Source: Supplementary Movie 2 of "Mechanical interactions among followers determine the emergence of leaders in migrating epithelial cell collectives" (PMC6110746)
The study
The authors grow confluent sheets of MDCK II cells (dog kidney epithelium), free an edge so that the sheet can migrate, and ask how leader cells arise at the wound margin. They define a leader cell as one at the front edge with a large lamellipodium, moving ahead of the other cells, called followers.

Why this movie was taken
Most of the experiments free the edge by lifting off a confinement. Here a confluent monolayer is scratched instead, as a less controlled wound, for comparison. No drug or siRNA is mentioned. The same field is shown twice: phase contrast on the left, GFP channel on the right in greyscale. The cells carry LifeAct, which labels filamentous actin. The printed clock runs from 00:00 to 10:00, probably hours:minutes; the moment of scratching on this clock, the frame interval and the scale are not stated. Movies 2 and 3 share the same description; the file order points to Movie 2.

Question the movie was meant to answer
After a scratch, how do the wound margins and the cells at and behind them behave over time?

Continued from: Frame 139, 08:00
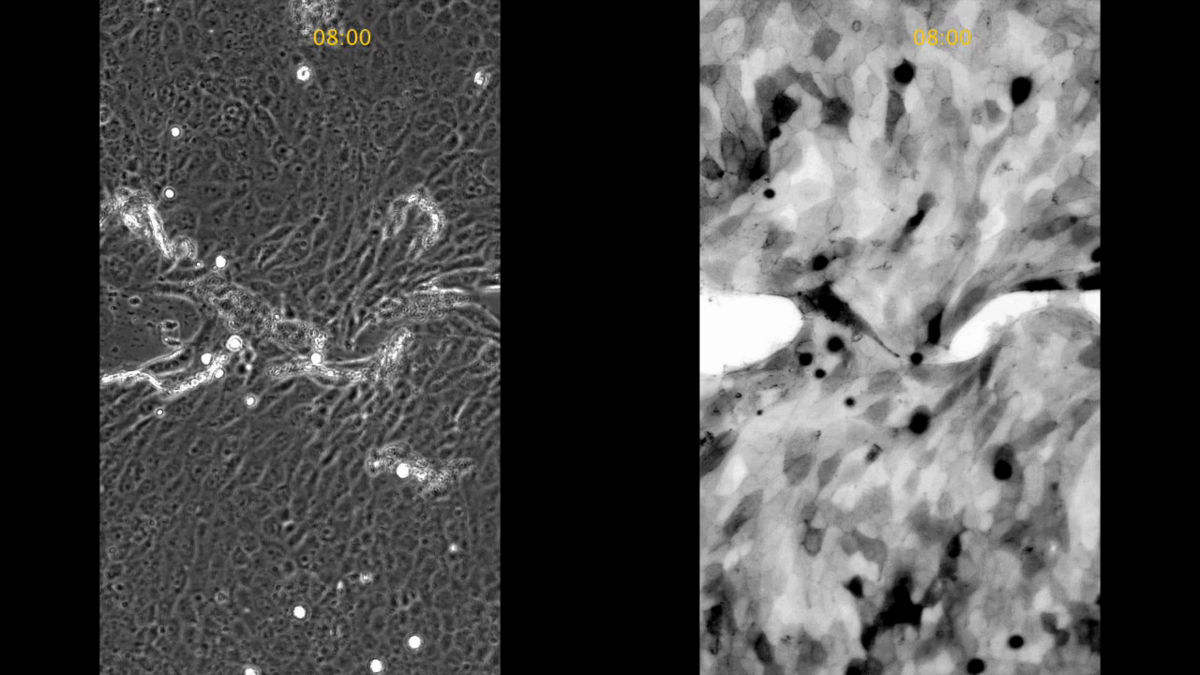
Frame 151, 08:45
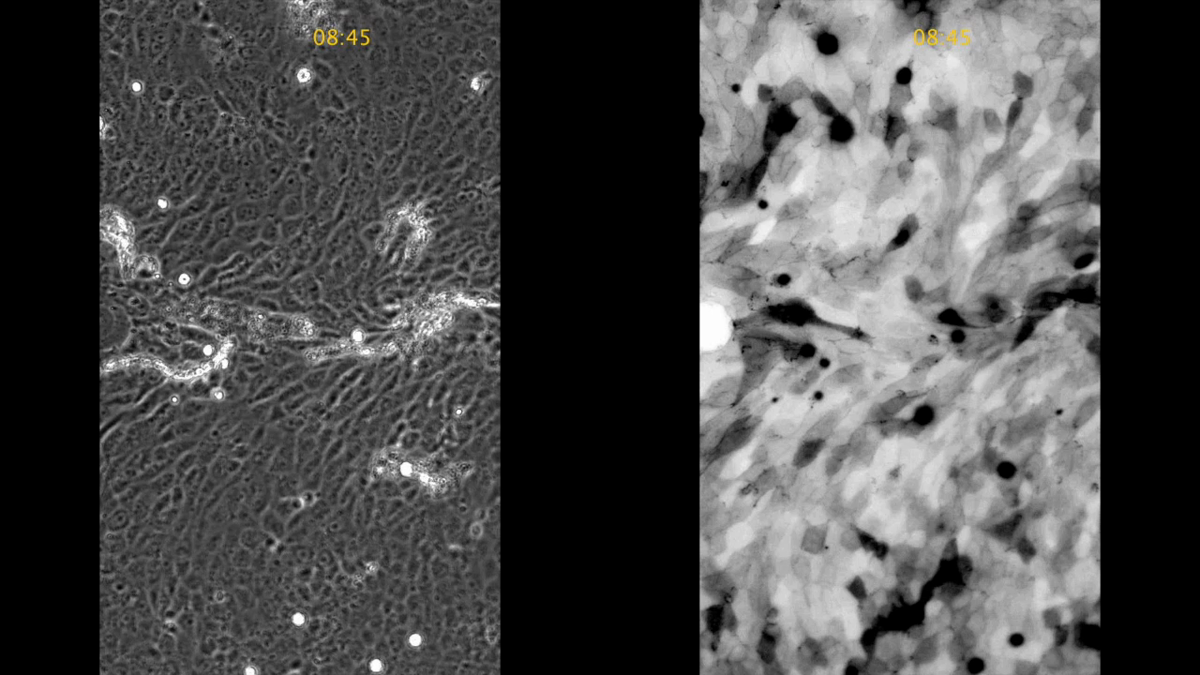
The sheet has sealed the right-hand gap and is zipping the left one shut. On the right, the broad finger from the lower margin meets the upper cells by 08:15. This encloses a crescent that narrows to a slit by 08:30 and disappears by 08:45, with a thin LifeAct-rich line along part of the seam. That line could be actin at new cell-cell contacts or a remnant of the wound-edge cable. The finger thus worked as a collective front that made contact first, while flanking cells finished closure from both sides; rim contraction may have helped.

On the left, the rounded end retreats as upper and lower cells join behind it, leaving a small, smooth-edged hole. The former leader candidate shortens its long process and lies along the seam, another sign that leading was temporary.

Lower followers stay elongated obliquely toward the seam, so their polarity or tension probably outlasts the free edge. Strongly labelled cells crowd the new seam as the fronts meet, though much of this contrast is probe expression.

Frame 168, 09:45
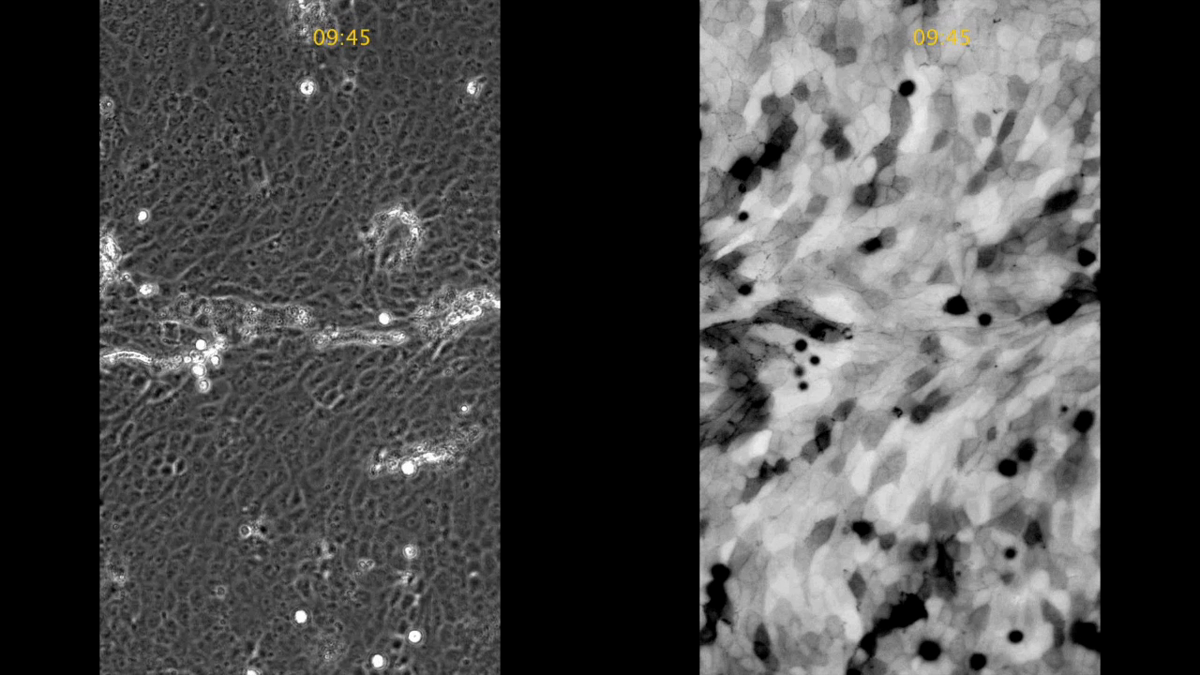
The last visible gap has closed, so the MDCK sheet is continuous again across the field and is now remodelling. The left hole shrinks rapidly to a small remnant at 09:00 and is gone from view by 09:15, which fits crawling cells aided by rim tension. With no free edge left, the cells on both sides slow markedly by 09:45, as expected when contact removes space to spread into.

The former leader keeps a process pointing toward the closing hole until about 09:15. It then shortens and broadens along the seam, its label weaker and streaked by 09:45, suggesting flattening and actin bundles as it joins the sheet. Below the left seam, a streaked, strongly labelled area broadens through 09:15, holds a compact, intensely labelled body at 09:30 and is a wider fibrous patch by 09:45. A cell there probably rounded and respread, though neighbours may have moved in.

Followers remain oblique to the seam, so alignment outlasts closure. Several strongly labelled lower followers become two-lobed or paired between 09:00 and 09:45, probably dividing. Rounded bodies cluster at the seam, probably dead cells not yet cleared.

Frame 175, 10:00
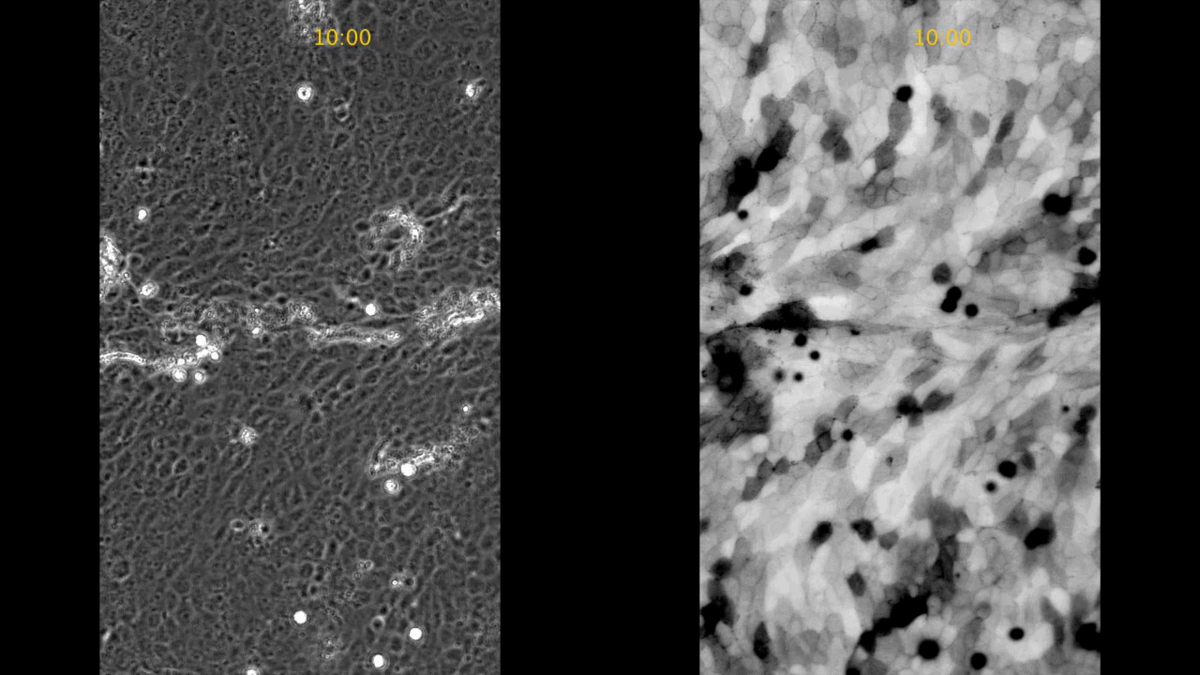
The MDCK sheet stays sealed and its inward migration has nearly stopped, while cells along the seam keep changing shape, so remodelling outlasts closure. The former leader's flattening was only temporary: by 10:00 it is again a compact, intensely labelled wedge, with thin processes drawn out along the seam. The fibrous patch below it also condenses around a dense centre. Actomyosin contraction or crowding by neighbours could cause both changes. A LifeAct-rich line now runs straighter along the seam, consistent with tension along new cell contacts.

Further along the seam, a compact, strongly labelled cell with neighbours converging on it becomes two-lobed, probably dividing, although fragmentation before extrusion could look similar. A new rounded, granular body among the lower followers is probably a dying or extruding cell.

Followers remain oblique on both sides, but below the seam their shared alignment is weaker than before 09:30 and slightly steeper, so it may be starting to relax. Over the whole movie, the scratch produced transient leaders and one lasting broad finger, but closure depended on several rows advancing together from both margins.

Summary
The MDCK sheet closes its wound by combining protrusion, adhesion to the substrate and mechanical coupling between neighbours. It begins as a closed epithelium (00:00). By 00:15 the scratch has removed a strip and left ragged margins fringed with LifeAct-free, probably dead material. Until about 01:45 the front rows stretch into free space without a clear leader, while deeper cells stay compact. From 01:45 to 02:45 leader candidates extend thin lamellipodia, separated by smooth arcs with LifeAct-rich rims, probably actin cables. By 04:15 the first candidate has turned sideways and bridged the recess beside it, and elongation spans several rows. Later leaders appear on both margins: a lower finger from about 04:00, and an upper cell that opens a broad lamellipodium at 05:00–05:30, draws most of it in by 06:15 and widens it again by 07:00. The margins meet around 07:15, and the remaining gaps close from their ends until about 09:15. Inward movement then fades, cells along the seam remodel, and followers remain oblique at 10:00. Arp2/3-driven protrusion, cadherin coupling and myosin tension would explain this sequence, but none was measured.

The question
The movie answers the question partly. It clearly shows both margins advancing by broadly similar amounts (01:30, 05:30) and meeting to form a continuous sheet (08:00–09:15). Cells at the margin first move without leaders, then form a few short-lived ones (02:45, 05:30, 07:15), and one margin keeps a broad finger from about 04:15 until contact. This order fits the biphasic behaviour the study describes, a leaderless phase followed by leaders and then new leaders, although whether pulling followers set it is not measured. Smooth, LifeAct-rimmed stretches can stall for about two hours (03:15–05:30) while the finger beside them advances. Cells behind elongate toward the wound in progressively deeper rows (04:15, 05:30), so closure is collective. How a leader is chosen remains unclear: damaged material obscures the margin in phase contrast, LifeAct brightness mostly reflects expression, and force and signalling are not measured. One field without a confinement-release control cannot show whether scratching changes leader formation. Timing also varies: in the companion scratch (Supplementary Movie 3) a broad outgrowth takes several hours and gaps remain at 21:45.

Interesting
First, the leader role may be a graded, reversible state: one cell widens, narrows and widens its lamellipodium between 05:00 and 07:15 without losing it completely. I am confident of the cycle, less of its cause. Rac and myosin biosensors with traction microscopy could show whether followers' pulling precedes each switch.

Second, a patch of damaged material behind the lower margin stays in place from 05:30 to 10:00, while LifeAct-labelled cells around and beneath it travel about two cell widths toward the seam. Living cells therefore probably crawl out under dead remnants that stay attached to something fixed. Confocal side views with a dead-cell dye would show what holds them.

Third, followers on both sides of the seam share one oblique tilt. The tilt is already present below the gap at 05:30, before the margins touch, so tension across new junctions cannot have started it. From about 06:45 the two sheets also slide in opposite directions along the gap as they approach, along roughly the same oblique axis, so cells may simply be aligned with their own migration. What sets that direction is unknown; traction maps and laser cuts across the seam, with and without α-catenin, would test it.

